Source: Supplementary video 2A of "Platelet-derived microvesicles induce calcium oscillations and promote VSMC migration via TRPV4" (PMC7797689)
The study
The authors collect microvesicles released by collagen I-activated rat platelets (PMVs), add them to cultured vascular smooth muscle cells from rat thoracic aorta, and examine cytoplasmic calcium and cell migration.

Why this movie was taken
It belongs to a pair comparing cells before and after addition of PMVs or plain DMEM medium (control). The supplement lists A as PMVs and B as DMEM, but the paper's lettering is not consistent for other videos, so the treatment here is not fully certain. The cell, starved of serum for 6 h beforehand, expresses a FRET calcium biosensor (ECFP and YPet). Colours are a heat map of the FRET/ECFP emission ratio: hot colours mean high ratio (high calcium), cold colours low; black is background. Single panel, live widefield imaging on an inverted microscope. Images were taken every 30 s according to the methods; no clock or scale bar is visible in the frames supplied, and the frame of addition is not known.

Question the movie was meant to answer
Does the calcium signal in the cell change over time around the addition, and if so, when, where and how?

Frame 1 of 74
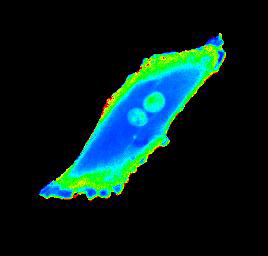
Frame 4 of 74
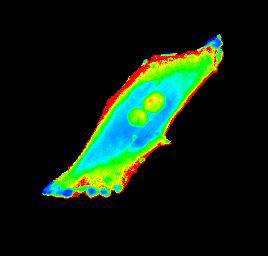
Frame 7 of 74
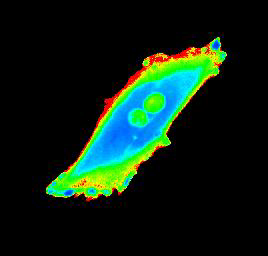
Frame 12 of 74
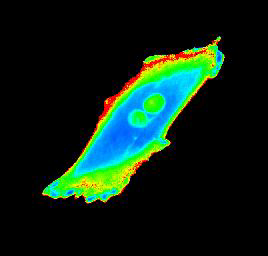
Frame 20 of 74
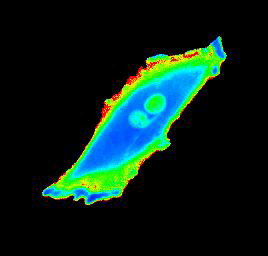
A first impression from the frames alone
Abrupt whole-cell calcium-like rise with a slow decline and no mechanical sign. Seen: between frames 3 and 4 the ratio rises in cytoplasm, nuclei and lamella together, then fades over many frames with no jump in outline or contraction. Known: store release or membrane entry can raise calcium within seconds, and pumps clear it. Inference: the long tail suggests continuing entry or release against clearance. A rise this large without shortening would suggest a cell with weak contractile coupling, as expected of cultured synthetic smooth muscle. pH, focus or illumination shifts remain possible.

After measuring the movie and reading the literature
Sudden calcium-type rise in a supposed control cell
In one muscle cell the calcium-sensor signal jumps everywhere within one frame and then fades unevenly, much as the paper describes after platelet vesicles, yet the paper's figure shows this same cell, in a quiet state, as its no-vesicle control.

The movie cannot show what caused the rise, or prove that it is calcium: only a colour map is supplied, with no separate channels, no addition mark and no second control cell.

What is seen, in one cell and one event, is firm. Between frames 3 and 4 the displayed ratio rises in both nuclei, cytoplasm and lamella, in 98% of interior pixels, by 0.194 against a prior scatter of 0.005. The outline does not shift. The signal then falls with a time constant near 8.5 frames to a level above the start. The fall is uneven: a near-alternating zig-zag runs through frames 5-54, in phase across the cell, and may be undersampled oscillation or acquisition noise. The lamella stays high. So a smooth slow decline is only partly right.

The claim of no mechanical sign is partly wrong. There is no step at frame 4, but the cell loses 3.1% of its area over frames 1-5 and regains it by frame 19. The loss began before the jump, so neither contraction nor its absence can be concluded, and weak contractile coupling is unsupported.

Three of five other movies show an abrupt rise at frame 12, one of them weakly; two do not. By eye all five are vesicle-treated cells of Figures 2-4, including calcium-free and TRPV4-blocked ones. The form of the event is the paper's main result.

The label is the remaining puzzle. The supplement lists 2A as vesicles, but Figure 2C shows this cell as DMEM and movie 2B is its vesicle cell. The supplement's letters also disagree with the figures for 3C and 4C, so they carry little weight. All three control stills resemble frames 1-3 and none shows the rise. DMEM means are flat or nearly so in Figures 2D, S8 and S10, though a mean of 8-10 cells can hide one.

Evidence against the vesicle reading: the figure label, the lack of a field shift at frame 4 when all five other movies shift at frame 11 or 12, and the smooth decline in 2B. I therefore put it at only 40%, with a response to medium alone at 23% (mechanical ATP release is a known route), a spontaneous event at 20% and an artefact at 17%. Raw ECFP and YPet images with the addition frame would decide. Nothing biologically new is shown; the value is a caution about one control cell.

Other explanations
1. Response to plain DMEM addition, about 23%. For: Fig 2C identity; ATP release on medium displacement is known (PMC5610203). Against: DMEM means are flat or nearly so in Fig 2D (n=10), S8B (n=8) and S10B (n=8, small bump), though means can hide one cell; no shift at frame 4; 4B shifts 5.0 px without a rise, but under a TRPV4 blocker.
2. Spontaneous event, with the addition at frame 55 or not in the movie, about 20%. For: frame 55 is the only displacement; 4C has a later interior step of +0.26 at frames 68-69 without a large shift. Against: 54 baseline frames would be unlike the 10-11 of the others; peak frequency in DMEM cells is reported as 0.01.
3. Exposure, focus or pH artefact, about 17%. For: the in-phase near-alternating zig-zag could be acquisition noise; fine detail below the nuclei fades and returns at frame 55, which suggests focus drift; no raw channels. Against: the jump is about twice any other step, outline stays in register, decay takes minutes.
Store release against membrane entry cannot be separated. Weak contractile coupling is not supported: 3% area loss was already under way, and calcium and force are uncalibrated.

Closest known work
PMC7797689 (source, read in passages): same rise, partial fall and jagged plateau after PMVs; what differs is that this cell is labelled DMEM and shown without a rise. PMC5610203 (passages opened): medium displacement releases ATP from many cultured cell types; no FRET movie of these cells. PMC11048225 (passages opened): PDGF-induced calcium rise in cultured airway smooth muscle by ECFP/YPet FRET; different agonist and tissue. PMC4190647 (search result only): spontaneous calcium oscillations in airway smooth muscle. Left as new: no biology, only the mismatch between this movie and its figure label.

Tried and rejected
Stage shift or splice at frame 4: rejected (0.14 px; outline XOR 292 equals the movie median). Interior saturation: rejected (0%); rim clipping is present. Movie wrapped end to start (centroids of frames 74 and 1 match): rejected, image difference 7.95 against 3.25-3.90 for neighbours. Channel test: impossible from a colour map. Matching stills to frames numerically: figure files not available to scripts, so done by eye. A folder other3 of unknown identity was not used.

